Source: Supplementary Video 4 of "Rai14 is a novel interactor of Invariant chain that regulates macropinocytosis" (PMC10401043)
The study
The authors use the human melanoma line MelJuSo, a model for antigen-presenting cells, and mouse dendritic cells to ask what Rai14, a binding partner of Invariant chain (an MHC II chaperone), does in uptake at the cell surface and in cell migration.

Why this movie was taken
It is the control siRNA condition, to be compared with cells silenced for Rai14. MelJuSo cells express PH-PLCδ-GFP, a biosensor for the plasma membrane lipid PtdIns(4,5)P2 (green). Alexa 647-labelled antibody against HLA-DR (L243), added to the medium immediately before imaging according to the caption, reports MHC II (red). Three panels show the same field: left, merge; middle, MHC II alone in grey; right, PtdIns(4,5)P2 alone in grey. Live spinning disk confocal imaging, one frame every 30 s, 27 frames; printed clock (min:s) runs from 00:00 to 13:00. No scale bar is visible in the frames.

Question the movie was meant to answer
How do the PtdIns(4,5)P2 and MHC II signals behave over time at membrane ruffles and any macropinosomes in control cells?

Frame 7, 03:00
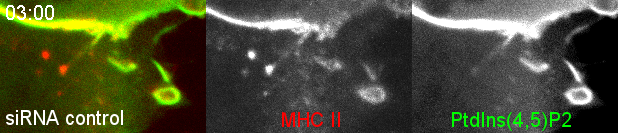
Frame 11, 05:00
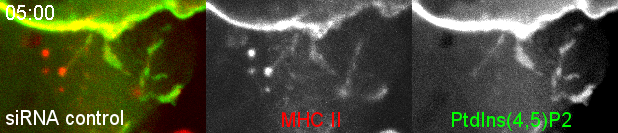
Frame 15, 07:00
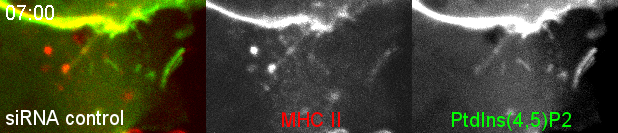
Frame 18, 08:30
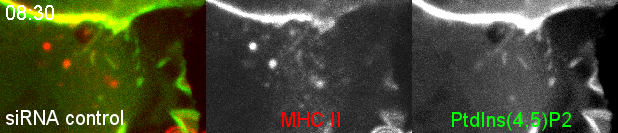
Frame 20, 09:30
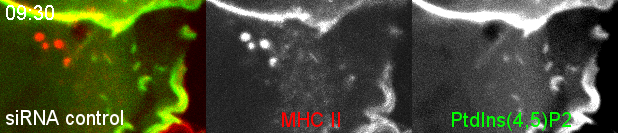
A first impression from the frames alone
Ring interiors carry sensor signal above nearby lamella or medium, so the rings may be hollow protrusions or blebs rather than cups. Frames: inside both rings the PtdIns(4,5)P2 sensor signal is grey, not dark. In frame 22 it is clearly brighter than the adjacent lamella. The first ring becomes a filled disc (frame 9) and the second opens into an evenly filled sheet (frames 25-27), whereas the vacuole deeper in the cell looks dark. Knowledge: a fluid-filled macropinosome lumen contains no cytosolic PH-PLCδ-GFP, while a bleb or upright protrusion cut across does. Inference: one or both rings may have cytoplasm inside, which would reverse the topology assumed in the notes. Blur from membrane above or below, or a cup floor in focus, is the main alternative.

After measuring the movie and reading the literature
Grey ring interiors do not prove hollow protrusions
The insides of two ring-shaped ruffles do glow above their surroundings, but two rings that the authors treat as uptake structures in companion movies glow too, and the first ring is followed by a swallowed-looking vesicle, so the glow alone cannot show cytoplasm inside; the second ring stays undecided.

The first reader asked whether two bright rings at the ruffling margin are cups holding fluid or protrusions holding cytoplasm. The test that would decide, a z-stack with dextran and a free cytosolic marker, does not exist here. My optical model also went against the simplest answer: neither a cup, a vesicle nor a cytosol-filled column reached the measured core brightness, and a roofed column came closer than a cup at each setting. Its optics and geometry are assumed, so I do not use it as support.

The observation itself holds in 2 of 2 rings and 5 of 5 frames of one cell. Cores read 114-159, against 37-72 in nearby lamella and about 0 to 16 in medium. They also exceed the cell body (46-48) and brightest lamella (about 80). If the rings belong to that cell, as Figure 4A's overview suggests, cytosol at body level cannot supply all the light. Membrane out of focus is the likely remainder, but that could be a cup floor or a protrusion roof.

Grey interiors are not special to this movie. One MHC II-filled ring in Video 5 has core 133-144 in a cell body of about 70, and the ring the authors circle in Video 3 has 67-92 against 46. Both are uptake structures by the authors' account. In 9 of 9 ring frames of Videos 4 and 5, MHC II relative to sensor is higher in the core than the wall, opposite to what added cytosolic sensor would give; broader far-red blur may contribute, and one Video 5 frame loses the effect under a channel shift. The dark vacuole carries neither marker and is no fair reference.

Ring 1's fate is the best evidence, from one event. A spot at its side loses sensor signal from 224 to 68 between frames 9 and 11 and stays MHC II-positive and sensor-poor in 7 of 7 frames 11-17. No such blob was in the searched area in frames 1-6, though other transient ones occur later. Continuity over 30 s gaps is inferred; the source paper's Figure 4A draws the same sequence. A protrusion reading of ring 1 is unlikely.

Ring 2 is undecided. It collapses into a flat sheet and no vesicle is found near it in frames 24-27. A collapsed cup, a cut-through fold or a late vesicle all fit. Lattice light-sheet work already showed that single planes mislead about closure and that drug-treated cups retract.

Seen: bright cores, their repeat in two movies, ring 1's successor. Untested: what fills the cores and why they glow. The reversed topology is not supported for ring 1 and cannot be judged for ring 2.

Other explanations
1. Ring 1 is a cytoplasm-filled protrusion or bleb, about 0.07: for, the model favours cytosol plus roof over a cup; against, its vesicle successor and red-filled core. A protrusion beside an unrelated uptake event cannot be fully excluded at 30 s. 2. Ring 2 is a cross-cut, partly cytoplasm-filled fold, about 0.3: for, it flattens into an evenly filled sheet (R/G 0.35-0.39), leaves no detected vesicle by frame 27 (0 of 4 frames), and the roofed-column model comes closer than the cup; against, its core R/G (0.50, 0.57) exceeds its wall and the sheet. A membrane roof would also lift brightness, so brightness excludes nothing. 3. Ring 2 closed, but its vesicle left the plane or is not yet visible, about 0.2: only 2.5 min are left, the same span in which ring 1's vesicle appeared. 4. Antibody held in the lumen adds to the red core: possible; medium reads only about 28. 5. Clipping and display scaling raise core/wall: certainly contribute in Video 4, but Video 5, with 1% clipped, shows 0.75-0.82 too.

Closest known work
PMC8355319 (opened, passages) is nearest: lattice light-sheet of macrophages; single planes can mislead on open or closed macropinosomes, and under LY294002 cups that seem closed retract to the surface. Same: ambiguity of one plane, collapse like ring 2. Differs: macrophages, membrane and PIP3 probes, drug-induced collapse. Left as new: nothing established; only that this melanoma movie has the same ambiguity. PMC10401043 (source, opened): same ring 1, called a closing macropinosome. PMC4310286 (opened, passages): ratio imaging against a second fluorophore, and PI(4,5)P2 rising after ruffle closure; different cell and probes. PMC3009604 (abstract only): bleb-associated macropinocytosis in endothelial cells.

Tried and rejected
Optical model: first run had an empty cytosol arm; rerun with it filled, it fails to reach the measured cores for any geometry and leans against the cup, so it is reported as adverse and not used as support. Dark vacuole as reference lumen: rejected, no marker on its membrane. Filled discs and sheets as cytosol controls for R/G (0.28-0.39): only suggestive, since their contents are not known; the frame 25 disc is green 185, well above the body, so bright structures above cytosol level are not limited to rings. Automatic holes in Video 5 other than the MHC II-filled ring were ignored; many are gaps at cytosol level (about 70). Video 5 frame 1 showed no hollow ring. Video 3 frame 43 detection landed elsewhere and was dropped. At frame 18 the vesicle track jumps 16 px to a brighter spot; identity after frame 17 is not claimed, although the paper's arrow continues to 8'30.

